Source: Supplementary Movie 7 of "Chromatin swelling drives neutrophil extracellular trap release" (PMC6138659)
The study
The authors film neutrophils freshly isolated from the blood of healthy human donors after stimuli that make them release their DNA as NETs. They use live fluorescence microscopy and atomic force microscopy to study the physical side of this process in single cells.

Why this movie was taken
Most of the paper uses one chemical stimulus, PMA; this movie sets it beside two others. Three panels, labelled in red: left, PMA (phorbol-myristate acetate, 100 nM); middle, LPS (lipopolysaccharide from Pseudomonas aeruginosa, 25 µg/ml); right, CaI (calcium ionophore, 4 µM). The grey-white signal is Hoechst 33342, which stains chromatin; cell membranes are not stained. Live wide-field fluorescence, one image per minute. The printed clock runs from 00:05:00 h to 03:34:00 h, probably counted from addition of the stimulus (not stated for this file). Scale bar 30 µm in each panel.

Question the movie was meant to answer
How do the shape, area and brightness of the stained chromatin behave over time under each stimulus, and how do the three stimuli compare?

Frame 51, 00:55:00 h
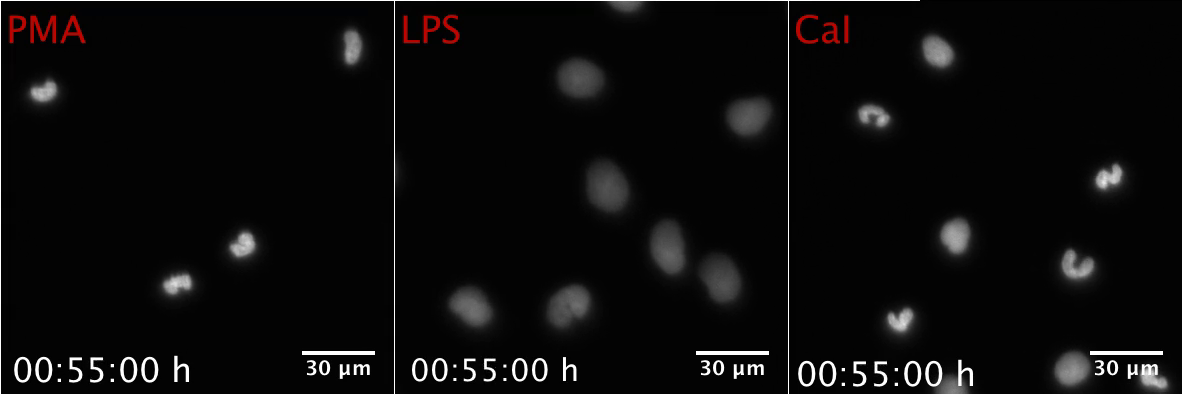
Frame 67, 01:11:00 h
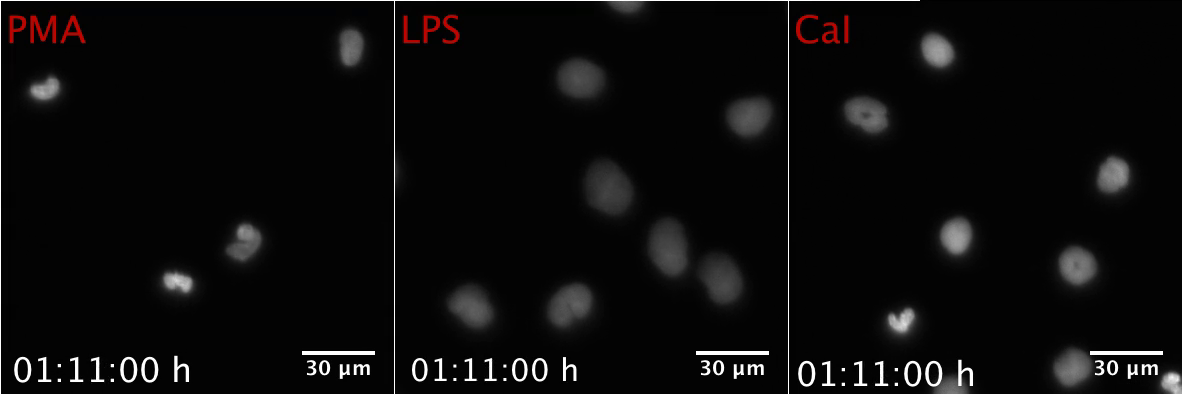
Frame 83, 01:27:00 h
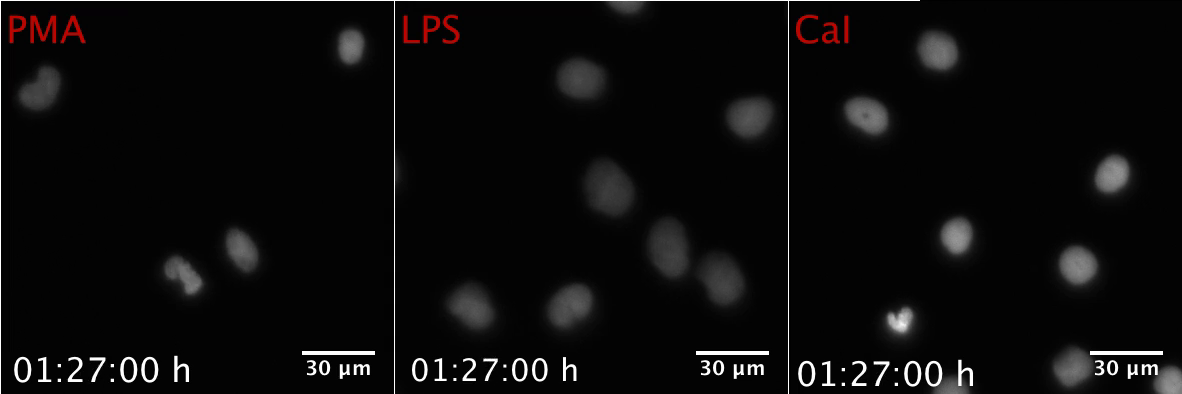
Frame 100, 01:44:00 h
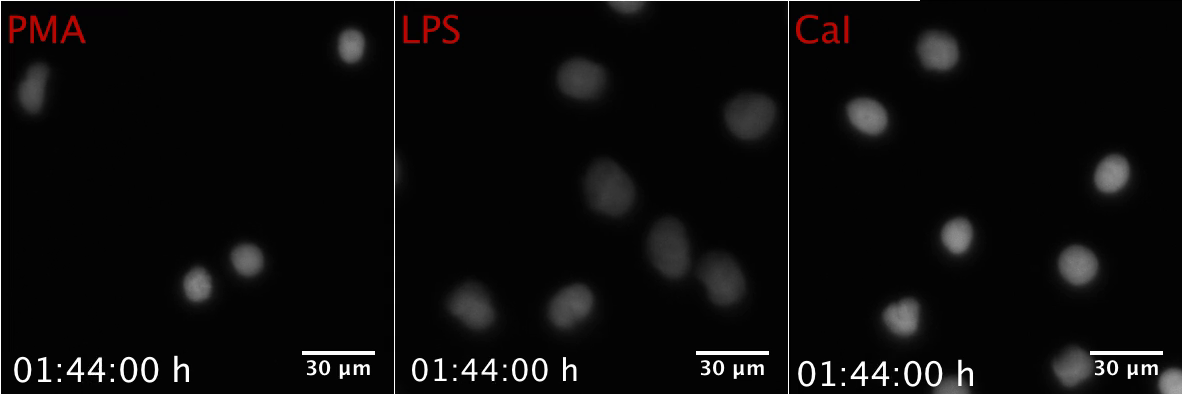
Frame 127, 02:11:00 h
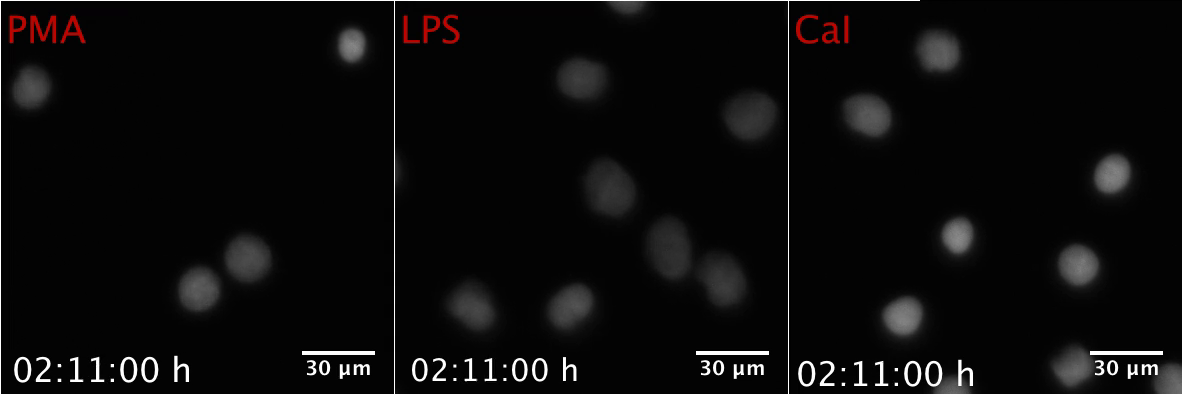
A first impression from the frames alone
Swollen chromatin contracts to a smooth disc, then expands explosively within a minute or two. Seen: after losing its lobes, the chromatin of three of four PMA cells shrinks and brightens into a compact oval or disc. It then jumps to a much larger, dimmer body at 01:52, 02:01 and 02:11-02:12. By the notes' times, onset-to-jump delay is about 44-61 min although onsets differ. Established: passive swelling of a loosened polymer does not reverse by itself, and the study's membrane-labelled PMA film shows cells rounding up before chromatin leaves. Inference: cell rounding or cortical tension squeezes the chromatin sideways and stores pressure, and plasma-membrane rupture releases it. The contraction would then be a visible warning of release, with a fairly fixed delay counted from decondensation rather than from stimulus.

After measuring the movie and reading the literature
Swollen chromatin rounds up, then bursts out
In PMA-treated neutrophils the loosened DNA usually spreads, narrows as the cell rounds up, and then suddenly expands, which the source paper already plots and explains as membrane rupture; a fixed delay before the burst is not supported.

What could not be tested comes first. This movie has no membrane dye, cell height or impermeant dye, so cause is borrowed from the paper's other experiments.

What is seen. Three of four PMA cells do what the first reader described. Swollen chromatin narrows by 27-36% in projected area and becomes rounder, then grows by about 60-70% in one or two minutes at 01:52, 02:01 and 02:11-02:12. Neighbours change at different minutes, which excludes focus or lamp drift. Total Hoechst steps up 23-29% with each jump. The fourth cell narrows by 8-9% and never jumps.

Repeats. In Movie 3, 34 of 42 timed cells contract by more than 10% first; eight do not. In Movie 12 it is 4 of 5, 6 of 7 and 4 of 5 timed cells at 23.5, 37 and 40 °C. The same test finds none in 7 LPS and 6 ionophore cells, as in the paper's Fig. 1d,e. The claim is therefore limited to PMA.

What it probably means. The cell is flat when chromatin fills it, then rounds up, so the same material covers less area; then the membrane breaks. Movie 1 shows the membrane footprint shrinking strongly in all six cells, although chromatin contraction is clear in only some. The paper shows height rising from about 4 to over 8 µm, membrane retraction and roundest shape just before release. Dye entry through the broken membrane is inference. Active squeezing is less likely given the paper's actin and tension data, but those tests did not score contraction. Total Hoechst cannot prove conserved chromatin: it falls slightly here but rises in all 26 Movie 3 cells checked.

What fails. A fairly fixed delay is not supported. It is 60 ± 31 min over 42 cells, and 59 ± 21 min in 26 contracting cells, relatively more variable than jump time from stimulation in both sets. Jump time does follow onset loosely (rho 0.73), partly because one must precede the other.

Is it new? No. The paper names the maximum (t2) and second rise (t3), plots the dip and jump in Fig. 1b and Supplementary Fig. 3a, and places over 90% of PMA cells in the group with a maximum before rupture. Fig. 4 adds pressure build-up and a delay that grows with cell size, a direction my Movie 3 data share (rho 0.43). The nearest other paper opened, PMC10418979, has swelling and explosive ejection in fixed cells only. What remains is the Hoechst step, an expected sign of membrane failure. Low interest.

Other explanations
1) Active cortical squeezing: the paper reports F-actin disassembly, tether tension down 77%, and little effect of late cytoskeletal or ROCK drugs, but its readout was decondensed nuclei, not contraction; not excluded, about 15%. 2) True chromatin volume loss or re-condensation: untested here; rising height argues against, Hoechst totals do not decide it; about 10%. These can act together with rounding, so the figures need not sum to 100. 3) Focus, lamp or splice artefact: neighbours change at different minutes; under 3%. 4) Fixed timer from decondensation: spread 13-147 min and cells that stay swollen; under 5%. A looser dependence of jump time on onset is compatible with the data.

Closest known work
Nearest is the source, PMC6138659 (opened): same contraction, jump and rupture account; it gives a variable, size-dependent delay instead of a fixed one. PMC10418979 (opened, passages): fixed-cell staging of PMA and A23187 NETosis with entropic swelling, filling of the cell and explosive ejection; no single-cell contraction curve. PMC7502743 not opened; PMC7132277 not available. Left as new: nothing in the main finding; only the Hoechst step, not found in the source text read.

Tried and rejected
Fixed delay (not supported). Contraction depth as predictor of delay: rho -0.26, p 0.14, not detected. Pre-rupture area against t2-t3 delay: rho 0.43, p 0.010, same direction as the paper. Contraction as necessary: 8 of 42 Movie 3 cells contract 10% or less (one edge cell has a doubtful onset). Contraction as sufficient: the fourth PMA cell narrows 8-9% without a jump. My earlier argument that steady Hoechst shows conserved chromatin is withdrawn (Movie 3 goes the other way). My earlier statement on LPS and CaI rested on a test that stopped at the first expansion; rerun properly it gives 0 of 7 and 0 of 6, with 3 of 4 PMA as positive control. An intermediate drawdown measure that counted pre-swelling nuclear shrinkage gave up to 23% in CaI and 19% in one LPS cell; restricted to after swelling, the largest is 8%. Failed or incomplete runs: checks.

